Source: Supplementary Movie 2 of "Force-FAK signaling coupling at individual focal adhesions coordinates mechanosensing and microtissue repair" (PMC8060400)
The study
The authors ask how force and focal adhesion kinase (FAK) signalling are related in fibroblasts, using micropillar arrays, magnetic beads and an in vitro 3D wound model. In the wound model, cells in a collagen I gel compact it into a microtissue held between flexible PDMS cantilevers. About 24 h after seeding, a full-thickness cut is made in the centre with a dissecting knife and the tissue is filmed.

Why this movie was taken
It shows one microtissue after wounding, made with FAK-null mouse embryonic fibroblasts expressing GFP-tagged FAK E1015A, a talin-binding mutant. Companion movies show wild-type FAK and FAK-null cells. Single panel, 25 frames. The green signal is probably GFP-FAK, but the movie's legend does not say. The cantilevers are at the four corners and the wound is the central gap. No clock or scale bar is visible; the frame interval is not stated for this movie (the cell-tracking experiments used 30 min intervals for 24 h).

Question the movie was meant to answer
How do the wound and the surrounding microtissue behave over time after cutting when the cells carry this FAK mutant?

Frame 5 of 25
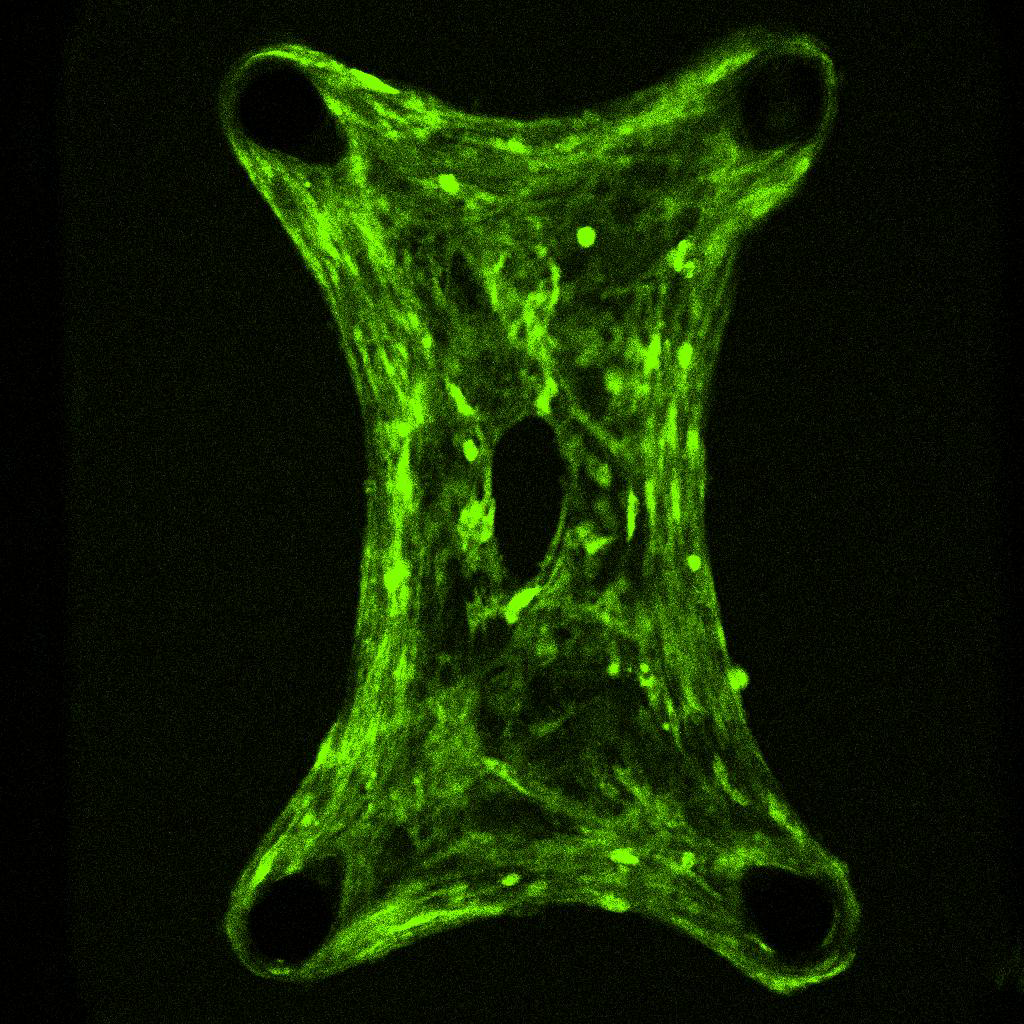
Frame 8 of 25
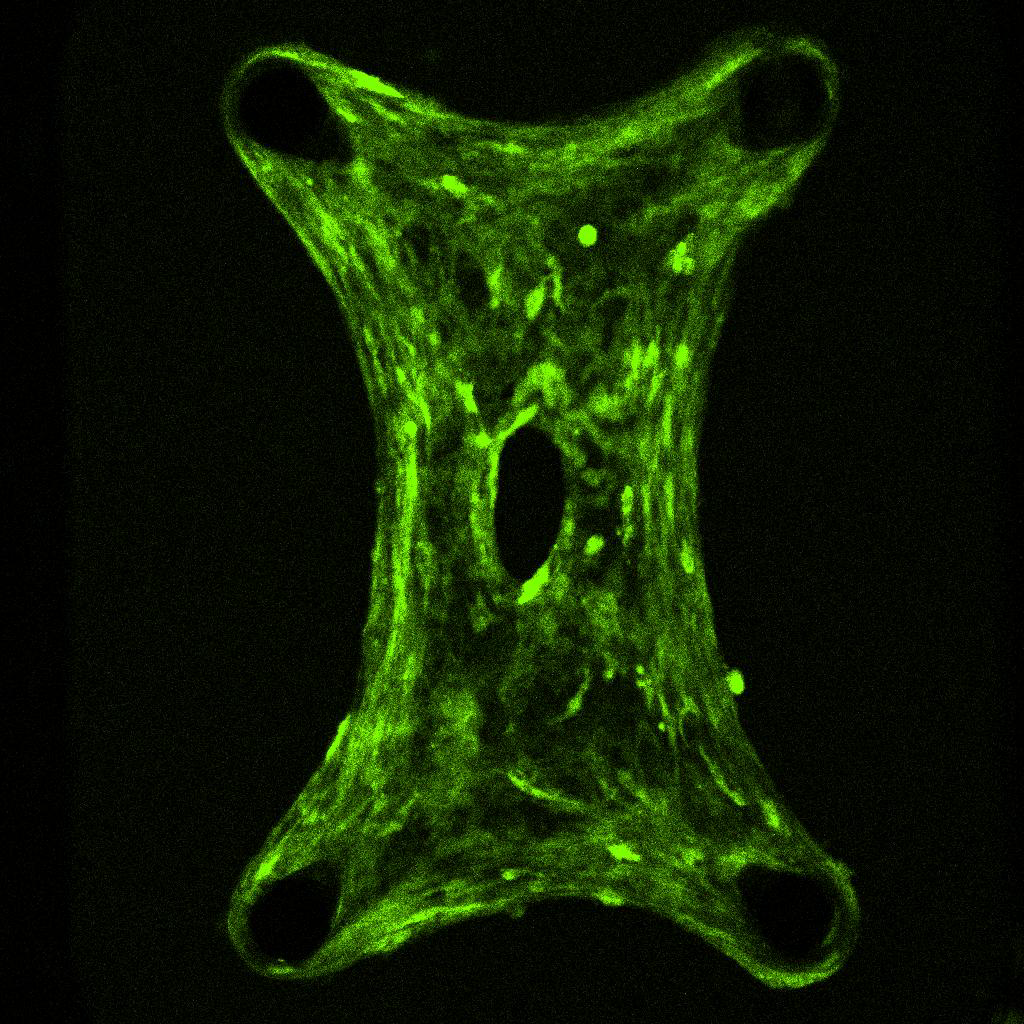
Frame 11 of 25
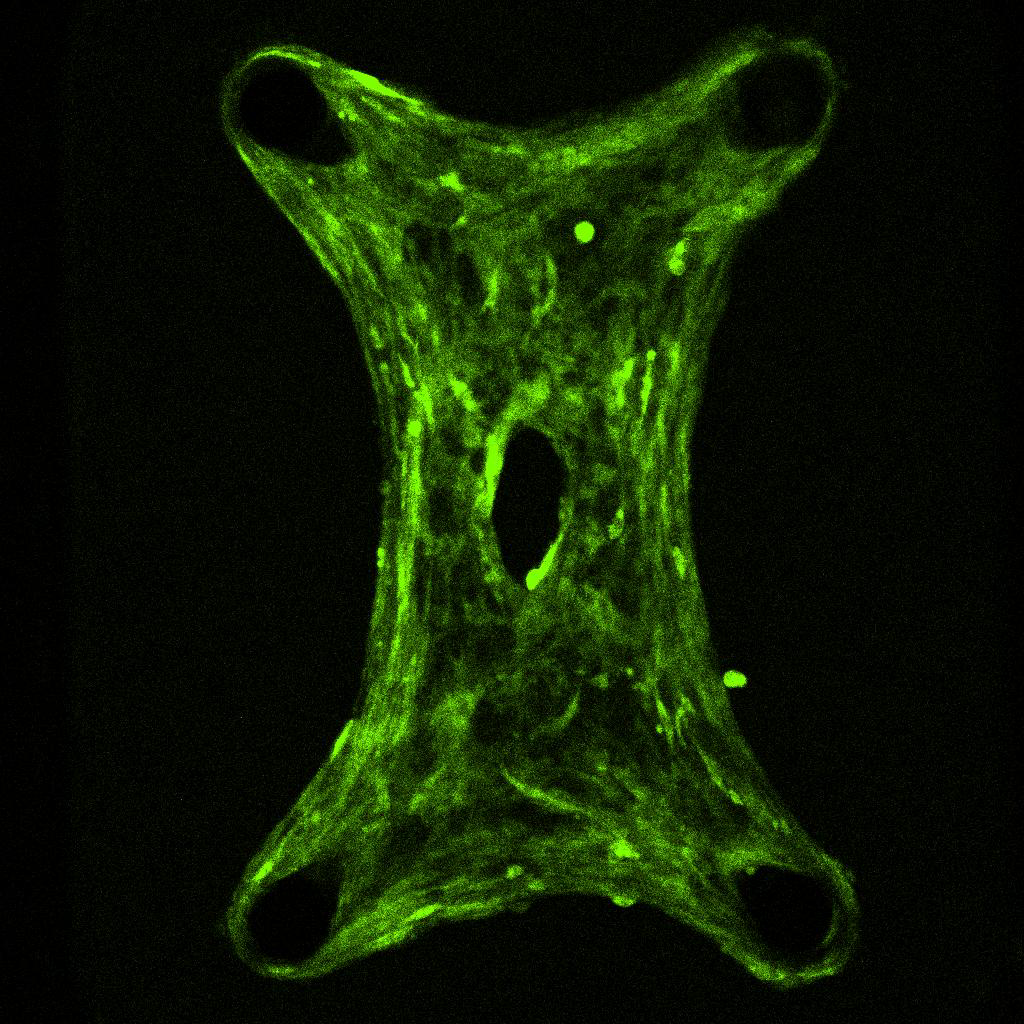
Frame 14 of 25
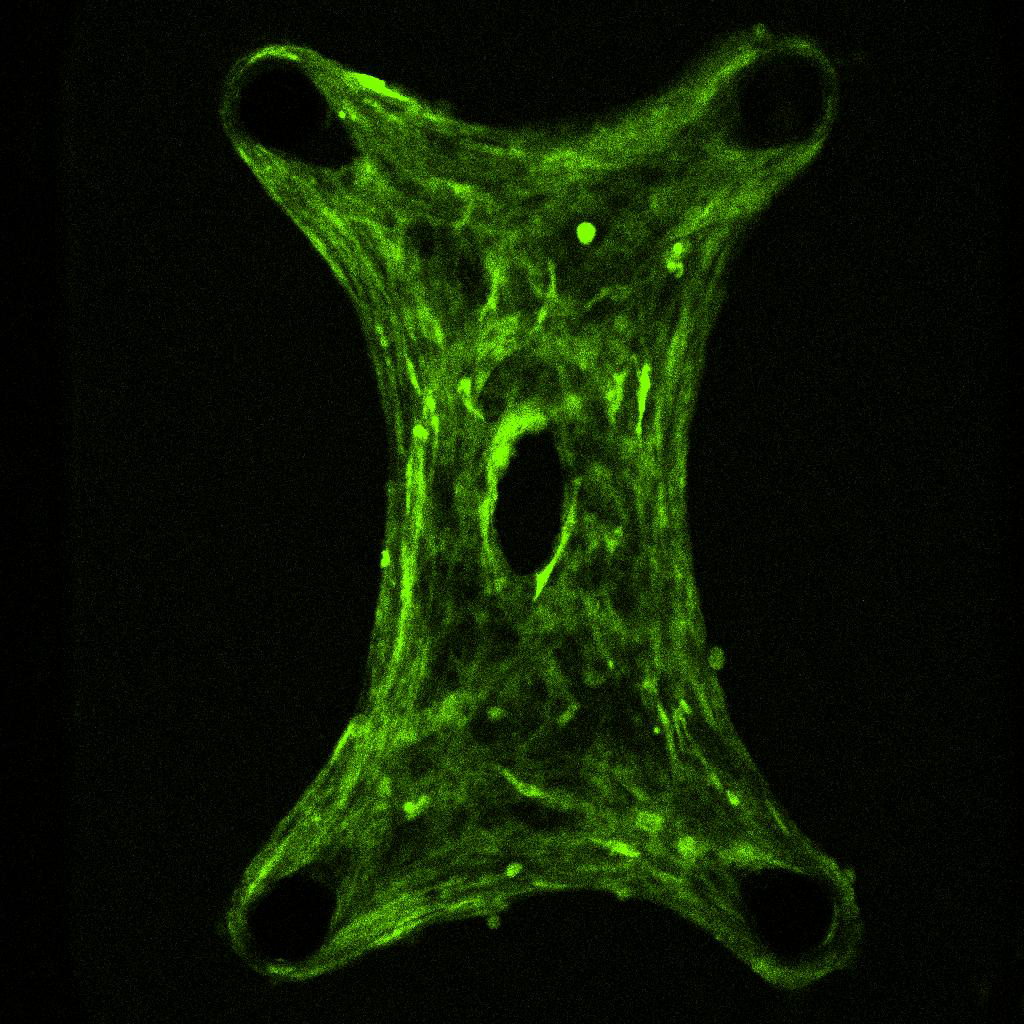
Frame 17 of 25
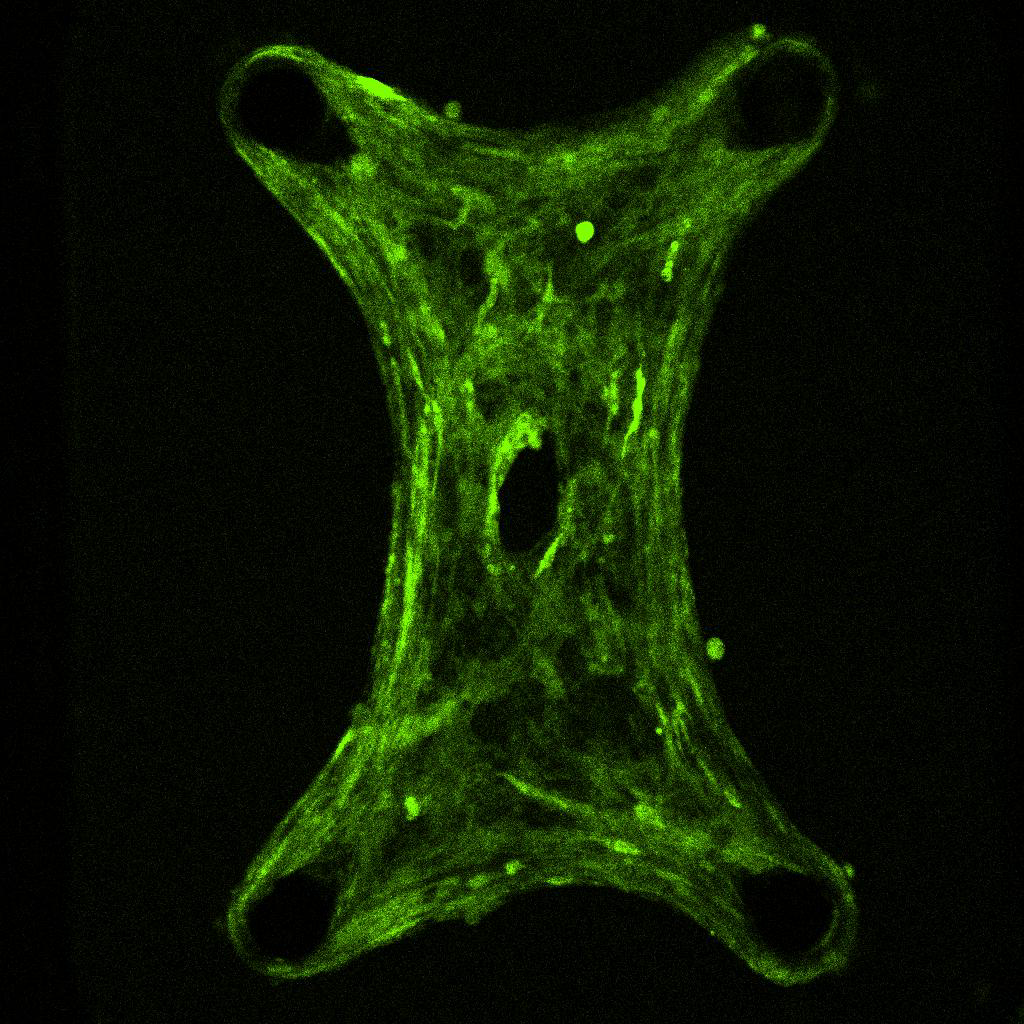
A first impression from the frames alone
The E1015A wound pauses at roughly a quarter to 30% of its starting area, then resumes local closure. Seen: the gap falls to about 30% of its area by frame 5. Until frame 14 it changes little more than the sheet around it, then shrinks again to about 7%. The waist keeps narrowing throughout and the posts hardly move. From the earlier companion comparison: the FAK-null wound stops at a similar size but does not resume, and the wild-type wound shows no comparable pause. Inference: there may be two separable processes, an early contraction that needs little FAK-talin binding and a later rim process that is delayed by E1015A and absent without FAK. Slow matrix assembly at the rim, or a temporary balance between rim and side-band tension, could set the delay. This is one tissue per genotype, with unequal cuts and an unstated frame interval.

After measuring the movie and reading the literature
Wound stalls, then starts closing again
In one lab-grown connective tissue whose cells carry a FAK mutant that cannot bind talin, the wound shrank quickly to about 30% of its size, lingered near a quarter for ten frames while shrinking about as much as the tissue around it, then began filling in locally but had not closed when filming ended.

This is one tissue per genotype, so whether the mutant causes the behaviour cannot be tested here, and no replicate, labelled matrix or cut experiment is available.

In the single E1015A tissue (1 of 1) the wound does pause and start again. Gap area falls to 30% by frame 5, creeps to 24% by frame 15, then drops to 7% by frame 25. A model with two breaks, near frames 4 and 15, is strongly preferred at two thresholds and barely at the strictest. The starting area is uncertain, because frame 1 is faint and depends on threshold. The later sizes are not.

The local measurement is the useful one. In frames 5-15 the hole lost 0.22 in log area and the nearby sheet 0.19 (interval 0.13-0.26 closest to the rim), so the hole was roughly carried by the sheet. Farther out the sheet lost 0.15, slightly less. In frames 15-25 the hole lost 1.27 and the sheet 0.13-0.31, so the restart is local. About half of that loss came in two frames, mostly at the lower pole, where dim material appears inside a bright rim cell.

In the FAK-null tissue (0 of 1 restarting) the hole falls to about 25% by frame 7. It then tracks its sheet overall, though in the last ten frames the sheet contracts and the hole barely changes. The wild-type wound (0 of 1 pausing) passes that size without stopping.

The two-process idea is mostly known. Sakar and colleagues described contraction and then fibronectin filling in this model, with a FAK inhibitor acting mainly from 8-10 hours. What remains new is a measured wait and restart in one mutant tissue. 'Early contraction needing little FAK-talin binding' is weakly supported: the first drop exceeds sheet contraction measured 20 px or more from the rim, and wild type was far ahead by frame 5. That fibronectin fills the gap is inference.

The source paper reports delayed and incomplete closure of E1015A wounds but no pause or restart. None of its plotted E1015A curves clearly matches this movie. The null movie also departs from four of five visible null curves and from the reported difference in tissue narrowing. These count against treating the movies as typical. Chance bridging of a narrow pole (about 25%) and cut shape remain open. The authors' raw E1015A curves would be the first test.

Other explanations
1. Chance bridging of the narrow lower pole by one or two rim cells, so timing says nothing about genotype: about 25% as the whole explanation. For: bursty, pole-first, one tissue; the E1015A hole is elongated in the pause (about 135 x 58 px) and the null hole rounder (about 110 x 83 px). Against: loss continues for ten frames and from several sides.
2. Cut shape or size rather than genotype: about 10% as the main cause, not excluded with 1 tissue per genotype. Starting areas at one threshold are 25,842 (E1015A), 31,225 (WT) and 34,899 px (null).
3. Temporary balance between rim and side-band tension: untestable here without force data or cuts. No waist event marks the restart. It could coexist with the best reading.
4. Artefact of bleaching, threshold, focus or splice: under 5% for the pause and restart. It does affect the size of the first drop.
5. Smooth slowing without a pause: disfavoured. Exponential-plus-constant and log-normal fits leave long runs of same-sign residuals in E1015A; the exponential fits null well (RSS 0.0054 against 0.082). Against me: at the strictest threshold the two-break model is barely preferred.

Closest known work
PMC4799373 (Sakar 2016, opened) is the nearest. Same: microtissue model, contraction stage then fibronectin filling, FAK inhibition acting mainly late. Differs: constant closure rate with no pause reported; 3T3 cells; kinase inhibitor, not a talin-binding mutant. What is left as new: a measured pause in which the hole tracks its sheet, followed by restart, in one E1015A tissue.
PMC10017124 (opened). Same: delayed gap closure in this model. Differs: laser wounds open for 4-6 h first, linked to clearing damaged matrix; knife wounds start closing within minutes.
PMC8060400 (source, opened): delayed E1015A closure, no pause or restart.
PMC7817247 (search result only, not opened): incision closure in endothelial-fibroblast cultures.

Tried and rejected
Optical flow returned nothing, replaced by patch tracking (23, 38). A script with a syntax error (29) was rerun as 34. The first WT segmentation picked interior dim patches (7); after the fix (14) WT values past about frame 8 are noise.
My first early-strain estimate used a 10 px search; a 24 px search for frames 1-5 gives -0.20 to -0.11, so the gap still far outpaces the sheet at the usable thresholds.
'About six times' after the restart was for one annulus; the range is about 4-10.
In the null movie the sheet contracts -0.10 to -0.12 in frames 15-25 while the gap changes only -0.03, so the null hole tracks its sheet over frames 7-25 (-0.21 against -0.21 to -0.25) but not in every interval.
Area over waist squared was dropped, since the posts fix the length.
Bright rim signal as restart trigger: it peaks at frames 9-13, before the restart, then fades (34). Null cells are also bright green (6), so green is not GFP-FAK alone.

